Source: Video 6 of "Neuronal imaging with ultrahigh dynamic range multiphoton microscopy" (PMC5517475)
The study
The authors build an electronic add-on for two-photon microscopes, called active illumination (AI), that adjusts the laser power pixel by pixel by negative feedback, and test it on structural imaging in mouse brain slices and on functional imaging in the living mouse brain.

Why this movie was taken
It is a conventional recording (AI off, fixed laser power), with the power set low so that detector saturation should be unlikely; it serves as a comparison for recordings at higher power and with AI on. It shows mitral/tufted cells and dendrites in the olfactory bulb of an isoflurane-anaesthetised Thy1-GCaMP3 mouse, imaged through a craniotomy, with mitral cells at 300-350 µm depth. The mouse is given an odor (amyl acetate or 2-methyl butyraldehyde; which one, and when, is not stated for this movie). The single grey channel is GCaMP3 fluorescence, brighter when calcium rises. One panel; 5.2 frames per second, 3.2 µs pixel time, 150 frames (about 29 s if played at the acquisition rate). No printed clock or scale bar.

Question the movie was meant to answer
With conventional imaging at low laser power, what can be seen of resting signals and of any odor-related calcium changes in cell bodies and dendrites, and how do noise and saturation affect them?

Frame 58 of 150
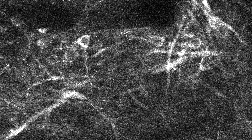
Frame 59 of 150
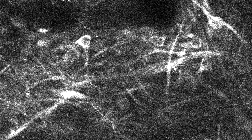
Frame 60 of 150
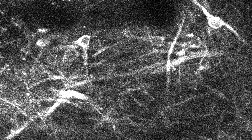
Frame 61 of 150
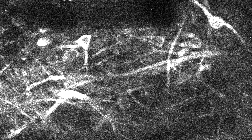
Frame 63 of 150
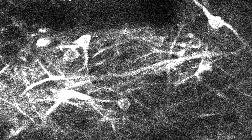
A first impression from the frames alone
Outer part of the lower-left dendrite brightens before the response, then fades while the inner part and soma stay at the ceiling. Seen: by frames 43-58 the whole process is a continuous bright line to the corner. From about frames 61-63 the inner stretch is solid and bright, but the outer stretch becomes hard to follow and only a patch at the corner remains. By about frames 101-116 the outer stretch is traceable again. Note 13 called its return better contrast, but its loss at the peak and its pre-response rise suggest a real opposite change. Inference: either two processes overlap and the outer one belongs to a cell that is suppressed during the response, or granule-cell inhibition stops spikes or calcium entry from reaching the outer part of one dendrite. Established: lateral dendrites receive granule-cell GABA input, which can limit spike spread. Raised neuropil haze is the main alternative.

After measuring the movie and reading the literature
One fading dendrite is really two crossing dendrites
What looks like one mouse olfactory-bulb dendrite whose far end fades during a smell is two overlapping processes: a thick one from a cell the smell excites, and a thinner one that passes it and, in this one recording, lost its own earlier brightness as the smell response began.

Whether odor suppresses the passing cell could not be tested properly: it needs repeated trials with the cell already active, and only one of three recordings has that. What follows separates this from what is seen.

The first reader's observation holds. In Video 6 the outer stretch rises from 44 to 92-98 levels above local background by frames 45-60, falls to 32 by frames 65-72 and settles near 46-50. At the corner, raw brightness falls from 190 to 140 while its flanks rise slightly. Farther in, haze doubles and explains much of the visible loss. The main outer segment's change, -53, lies outside all 8 control lines (-18 to +33); the next segment only barely does. Drift is zero, a corner spot stays in place and keeps its brightness, and the outer stretch is not clipped.

It is not one dendrite. In Videos 6 and 8 (2 of 3) the outer line lights on its own and can be followed before, across and beyond the soma. Inside the soma, brightening is concentrated within about 2 pixels of that line (+14 and +23) and is small or absent farther away (-4 to +4). The whole-soma average does rise in Video 8, 121 to 137, mostly for this reason. In all 3 movies the bright axis shifts at odor in opposite directions near the tip and near the soma, as expected of two crossing processes. Who owns the passing process is inferred, since there is no depth stack.

In Video 6 the fall begins at frame 57, as the odor response starts; it is three times the largest fall elsewhere in that movie (65 against 19) and faster than the end of a spontaneous bout in Video 8 (3.5 against 24 frames). This makes an odor-driven cut-off somewhat more likely than chance. Against it, the signal only returns to rest, the changes in Videos 7 and 8 (-8, -9) are within the control spread, and Video 8 shows no rebound. No mechanism was tested, and block of spread within one dendrite is not needed.

The source paper states that increases and decreases occur and plots decreases in another field. Fig. 5D and 5E picture both states of this field without comment in the passages read. The nearest paper opened, PMC8059884, reports suppressed mitral/tufted responses; contamination by overlapping processes is also known (PMC8815790). What remains is a single example, and a caution: a region drawn along this line mixes two processes.

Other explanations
1. Inhibition stops spread into the outer part of one dendrite: about 3%. For: outer dims while inner is bright. Against: the outer line passes the soma and lights without the rest of it (2 of 3 movies), and the axes differ (3 of 3).
2. Haze or lost contrast as sole cause in Video 6: about 10%. For: flanks double; raw outer stretch stays above rest. Against: raw corner falls 50 levels; outerA change lies outside 8 of 8 control lines. In Videos 7 and 8 haze is enough to explain the poor visibility.
3. Chance end of a spontaneous bout at odor onset: about 35%. For: a bout ended about 15 frames before odor in Video 8, with a largest fall of 38 levels. Against: the Video 6 fall is faster and starts at frame 57. n = 1 bout each.
4. Drift or focus: about 2%. 0.0 px drift, corner spot unchanged. A small axial shift cannot be excluded without depth data.
5. Saturation: rejected for the outer stretch (0% clipped); it does distort the soma and inner stretch (14%).

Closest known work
Nearest opened: PMC8059884 (passages): suppressive odor responses of mitral/tufted cells in mouse bulb, nearly always with reduced glutamate drive, and weak suppressive glutamate signals on lateral dendrites. Same: decreases on odor beside increases. Different: averaged trials; no overlap problem. Left as new: only this example, a passing process that loses its pre-odor brightness while crossing an excited cell, in one trial.
PMC5517475 (source, opened): increases and decreases stated and plotted for another field.
PMC3610170 (opened, passages): lateral-dendrite spread in anaesthetised mice and its control by granule cells; the reader's idea, not needed here.
PMC8815790 (opened, passages): overlapping dendrites contaminate calcium traces; same pitfall, different tissue.
PMC5329072 (listing only, not opened).

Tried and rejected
Corrected after checking: my first statement that the soma does not change in the bouts was too strong. The whole-soma ROI rises 16 levels in Video 8, so the soma was split by distance from the passing line. Also withdrawn: the earlier estimate of a 49-level fall over 5 frames in Video 8, from noisy 2-frame means; with 4-frame means it is 38, against 65 in Video 6.
Rejected: lateral drift, clipping of the outer stretch, block of spread along one dendrite. Not rejected: chance timing.
Failed tests: corner control lines ran off the frame; ridge fits beyond the soma are negative because of bright neighbours; seed correlation in Video 7 uninformative, no bout. The supplement labels Video 8 as 3.2 fps and Videos 6-7 as 5.2 fps, so decay times are compared in frames; at 3.2 fps the Video 8 decay would be slower still in seconds.

